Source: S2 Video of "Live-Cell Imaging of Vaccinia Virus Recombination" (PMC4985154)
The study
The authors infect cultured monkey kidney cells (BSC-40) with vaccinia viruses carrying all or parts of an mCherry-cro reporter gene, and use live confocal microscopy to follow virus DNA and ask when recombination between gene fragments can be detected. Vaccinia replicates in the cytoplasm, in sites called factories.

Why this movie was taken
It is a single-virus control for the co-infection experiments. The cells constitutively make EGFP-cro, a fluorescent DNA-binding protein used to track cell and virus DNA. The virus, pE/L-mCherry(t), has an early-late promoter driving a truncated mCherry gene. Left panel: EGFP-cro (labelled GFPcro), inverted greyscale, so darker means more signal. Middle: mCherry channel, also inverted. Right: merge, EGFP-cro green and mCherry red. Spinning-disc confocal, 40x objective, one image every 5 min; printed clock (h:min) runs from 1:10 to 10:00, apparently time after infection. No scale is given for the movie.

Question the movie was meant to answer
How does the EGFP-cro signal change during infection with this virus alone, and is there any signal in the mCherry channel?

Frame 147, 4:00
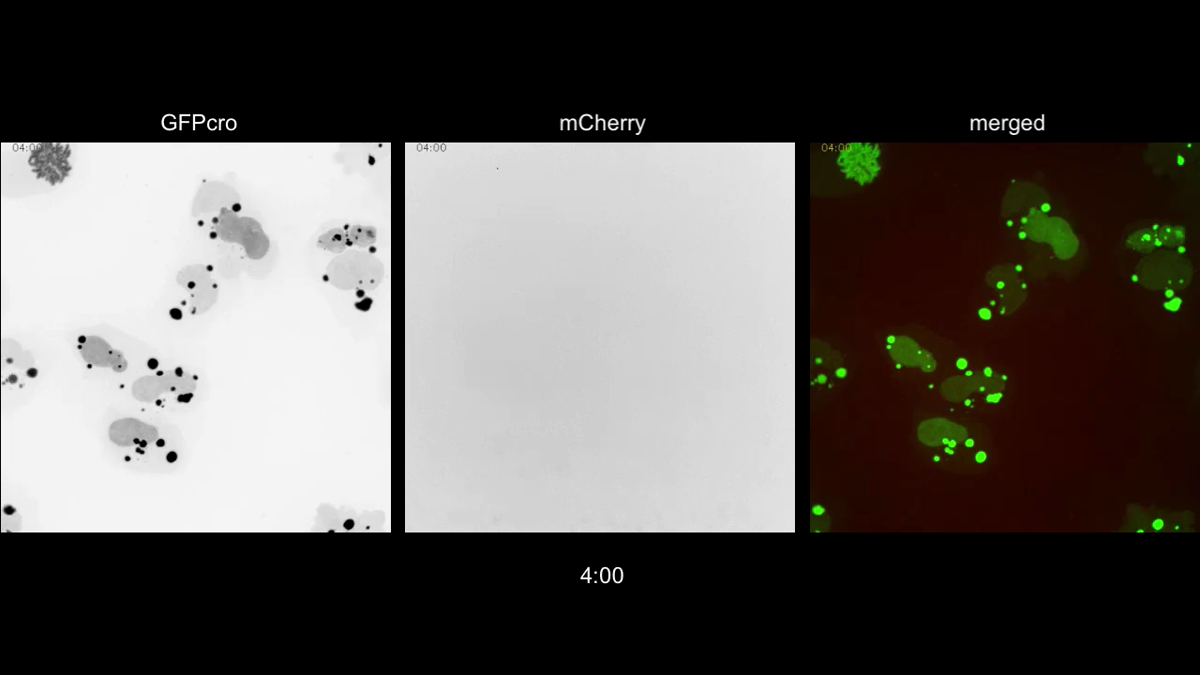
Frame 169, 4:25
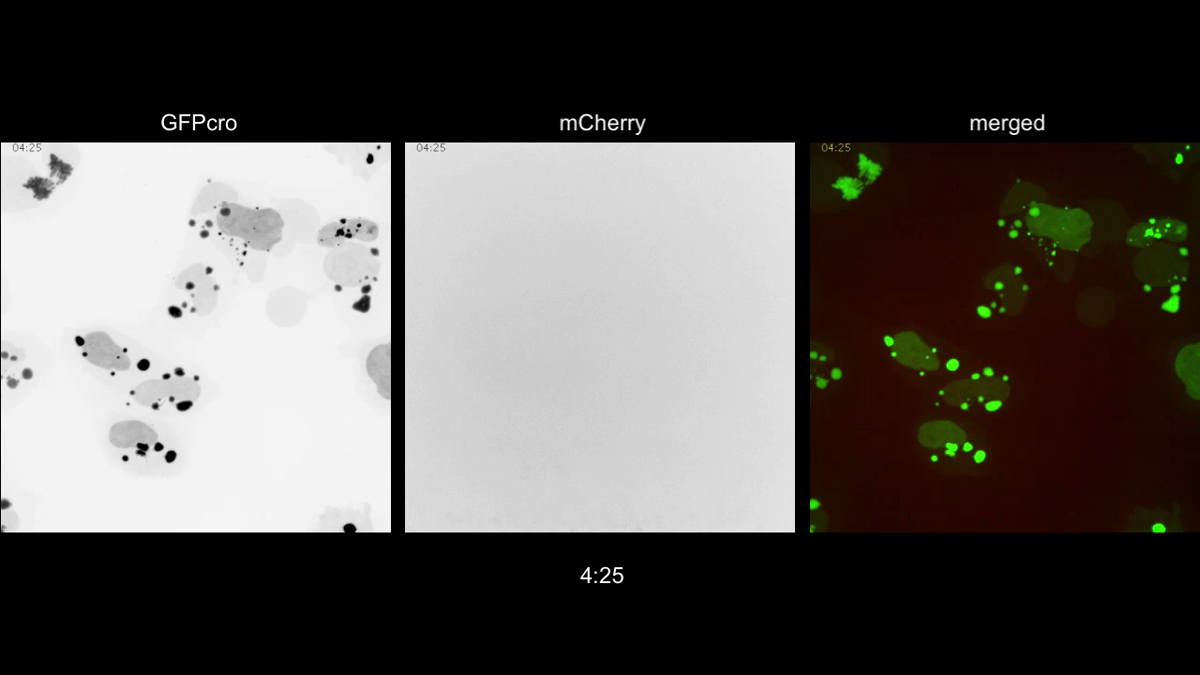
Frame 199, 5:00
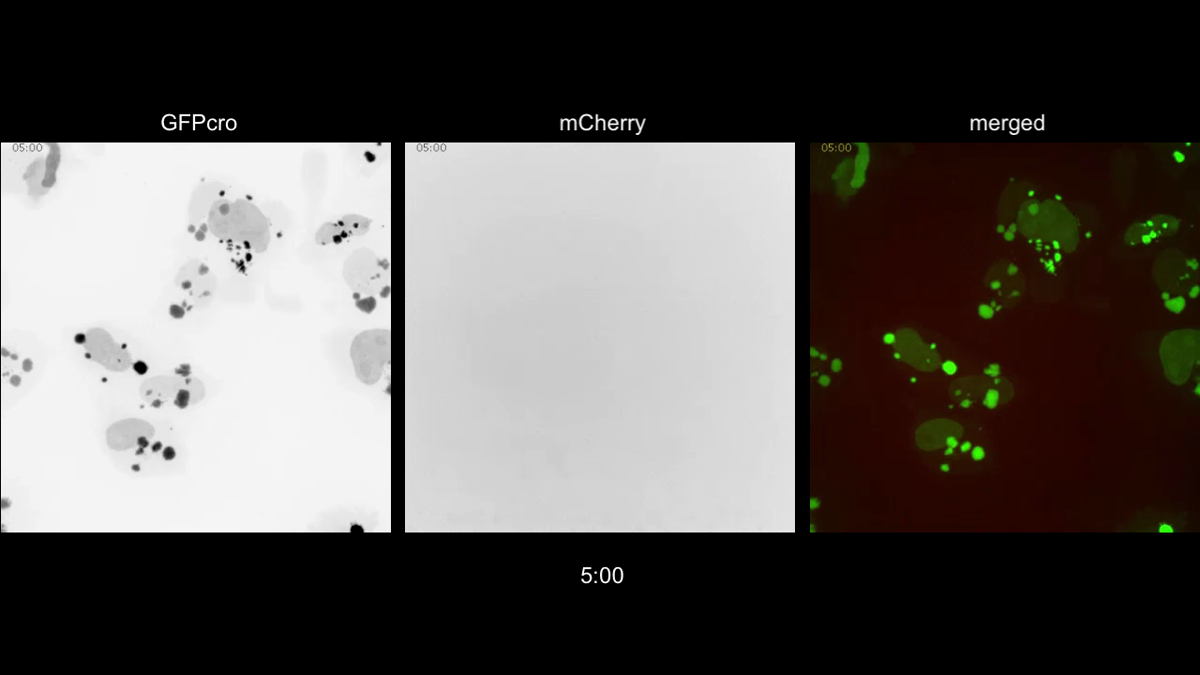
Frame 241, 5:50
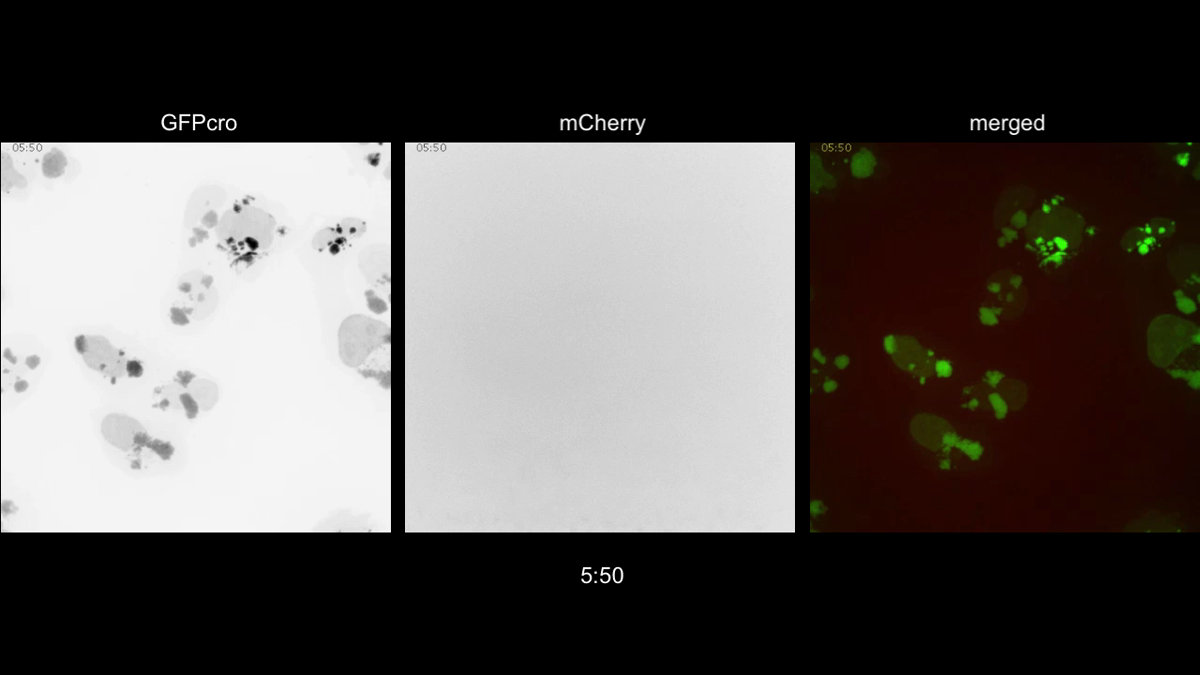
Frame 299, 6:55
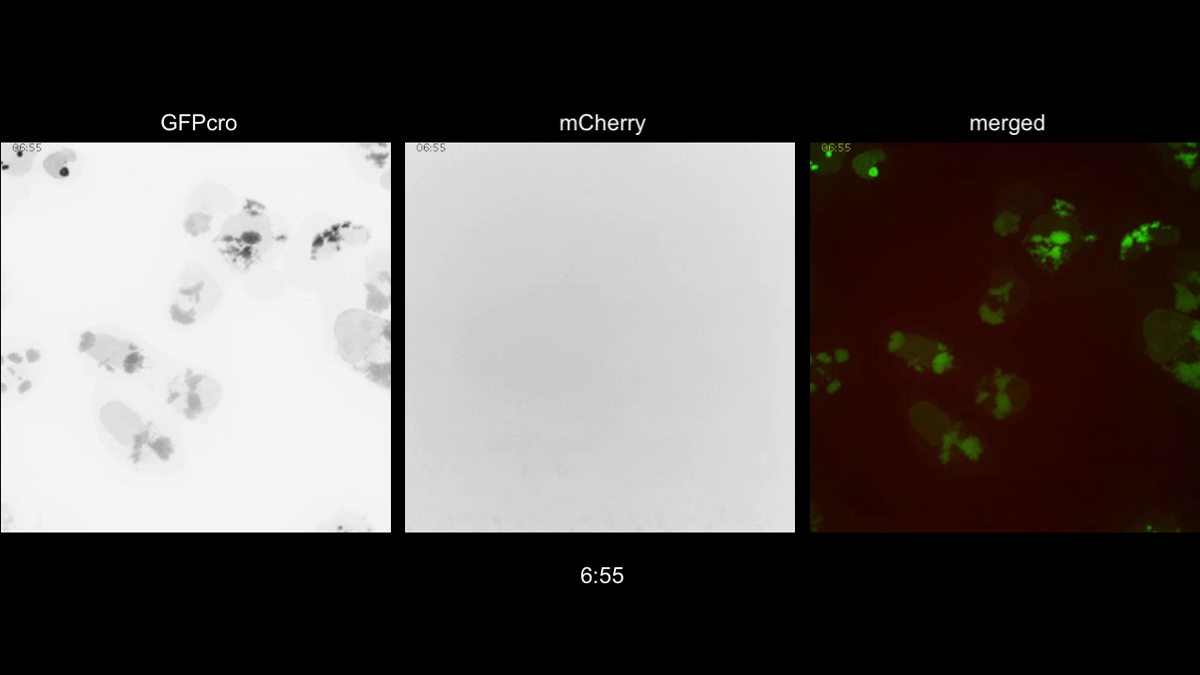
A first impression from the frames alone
Factories loosen roughly together within a cell but hours apart between neighbouring cells. Seen: in the central and long-nucleus cells, large and small EGFP-cro factories pale or fray within about 15-40 min of one another (4:25-5:00). The round factory at the facing tip of the left dark nucleus lies very close to the long-nucleus cell's ragged ones, yet stays dense and smooth until about 5:40. The large upper cell's factories are still dark beside the already pale ones of its neighbour. Known: late gene expression and virion assembly change factory structure. Inference: a cell-wide signal, such as late-protein level, may open all factories in a cell whatever their size or start time. This goes beyond the earlier note that factory age is not sufficient. The synchrony is approximate and some factories lag.

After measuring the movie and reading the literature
Virus factories fade cell by cell, mostly a label effect
Virus DNA factories in one infected cell fade at similar times, and those in neighbouring cells up to about an hour apart, but in the cells measured this mostly follows how much fluorescent label each cell holds, how big each factory is and when the cell was infected, and fraying of the factories was not shown to be synchronous within cells.

Vaccinia copies its DNA in cytoplasmic factories, here lit by EGFP-cro, a DNA-binding label made by the host cell. The first reader saw factories loosen together within a cell but hours apart between neighbours, and proposed a cell-wide trigger such as late-protein level.

First, what did not come out. Within-cell synchrony of fraying was not shown: outline solidity gives ICC 0.12 to 0.32 with 7-8 factories, none significant, and in two of three cells factories fray about an hour apart. Spreading is borderline at best (1.5-fold area: ICC 0.41, p = 0.059, n = 18; no effect among the 12 larger factories). Power is low, so a weak cell effect cannot be excluded.

The pattern of fading is real. Nineteen factories in six cells cluster by cell (within-cell SD 18 min, cell means 30 min, ICC 0.67, p = 0.0014). Cell means span 71 min rather than hours. The round factory beside the left dark nucleus appeared at 2:10, among the first, and faded at 5:32, among the last, so a factory's own age does not set the clock. Fading and fraying also part company: P0 and E0 fade by 4:10 but stay round for over an hour.

Fading has a simpler reading. Factories are clipped to black until their label falls. Larger ones emerge later within a cell (rho 0.92). Size and nuclear EGFP-cro at about 4:00 give R2 0.92 in five cells, and 0.80 when each cell is predicted from the others; in S1 the fit is 0.84, or 0.73 without the late cell, although size adds little there. The large upper cell was simply late: its dark factories appear at about 4:05. Against this, label at 1:40 predicts less well and leaves a cell effect, so label and infection stage are not separated.

Companion movies bear on the trigger. In S5, I1-mCherry does come on across a cell's factories together, so a cell-wide programme exists. But two cells that switch on together fade at different times, the EGFP-rich one later for its larger factories. In S6 the cell that fades first makes A5-YFP last. That is one pair of cells per movie, and no movie blocks late expression.

The paper describes late blurring and simultaneous reporter signal in all factories, without timing individual factories. Later papers link diffuse factories to maturation and report cell-to-cell timing differences.

Verdict: fading clustered by cell is confirmed; synchronous opening is not; the late-signal cause is unsupported and untested directly.

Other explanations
1. Cell-wide late-protein level opens all factories (first reader): about 15% as a contributor to spreading, under 5% as the cause of the fading order. For: in S5 I1-mCherry becomes detectable in 3 of 3 measured factories of the left cell by 4:40-4:55, and about 6:10 in two cells whose factories began later, so a cell-wide programme exists; borderline cell effect on 1.5-fold spreading. Against: in S5 the left and upper cells turn on I1 at about the same time, yet the left factories fall below 180 at about 5:25-5:40 and the upper cell's two larger ones only after 6:10-6:25; its smallest is already 152 at 6:10. In the same 4:40-6:10 the largest factories spread about 3.6-fold and 2.4-fold. In S6 the right cell fades first (below 120 at about 4:30, left about 5:45) but shows A5-YFP later (5:45 against 5:00-5:15). These are one pair of cells in each movie. 'Whatever their size' is contradicted for fading in S2. The decisive test, blocking late expression or assembly, is not in these movies.

2. Infection stage/start time as the main cause, about 20%. Explains U and S1's late cell, and the residual cell effect with label at 1:40. Against: L's first factory (2:10) is as early as those of C and M (about 2:00-2:25) yet L fades later.

3. Each factory's own age, under 5%: L1, one of the first, is among the last to fade.

4. Photobleaching as sole cause, under 5%. In S5 one apparently uninfected nucleus falls 147 to 87 by 4:10 and then stays mostly at 66-93; an infected one falls 175 (2:10) to 95 (4:10), 33 (6:40), 16 (9:40). Bleaching may contribute.

5. Drift, focus or splicing, very unlikely: neighbours in the same image behave differently and steps are regular.

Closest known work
Nearest: PMC6964908 (2020, opened): same cell line and virus; factories become more diffuse as they mature, ER boundaries are lost during growth or assembly, and packaging is suggested to upset viroplasm stability at 5-6 h. It does not, in the passages read, compare timing within and between cells.
PMC11347022 (2024, opened at passages): early and post-replicative start times vary strongly between cells and with virus dose; whole-cell reporters in HeLa cells, not factories.
PMC4985154 (source, opened): late blurring, and simultaneous reporter signal in all factories.
PMC2820930 (original EGFP-cro work): not in the open collection, not read.
Left as new: only the per-factory fading times and their dependence on size and cell label, a measurement caveat rather than new biology.

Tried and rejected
Circularity as a fraying clock: sensitive to mergers; solidity was added but leaves only 7-8 factories. B0 was lost at merger after 4:55; some tracks merge (C0/C1 after 5:20; M0/M1/M3 after 6:15; M1's early track coincides with M0's, E1's with E0's), so start times of small factories were not used and E1's early values (4:15 by circularity and solidity) are unreliable. Peak x area before about 5:10 rejected because of clipping. Decay slopes for U (rising) and BR (few points) unusable. In S5 the reading beside the drawn arrow (36,212 at 4:55) was ignored. In S1 only 10-12 factories gave crossing times, and nuclear positions for the label fit were set by eye. S6 values are for a box around each cell, not single factories.

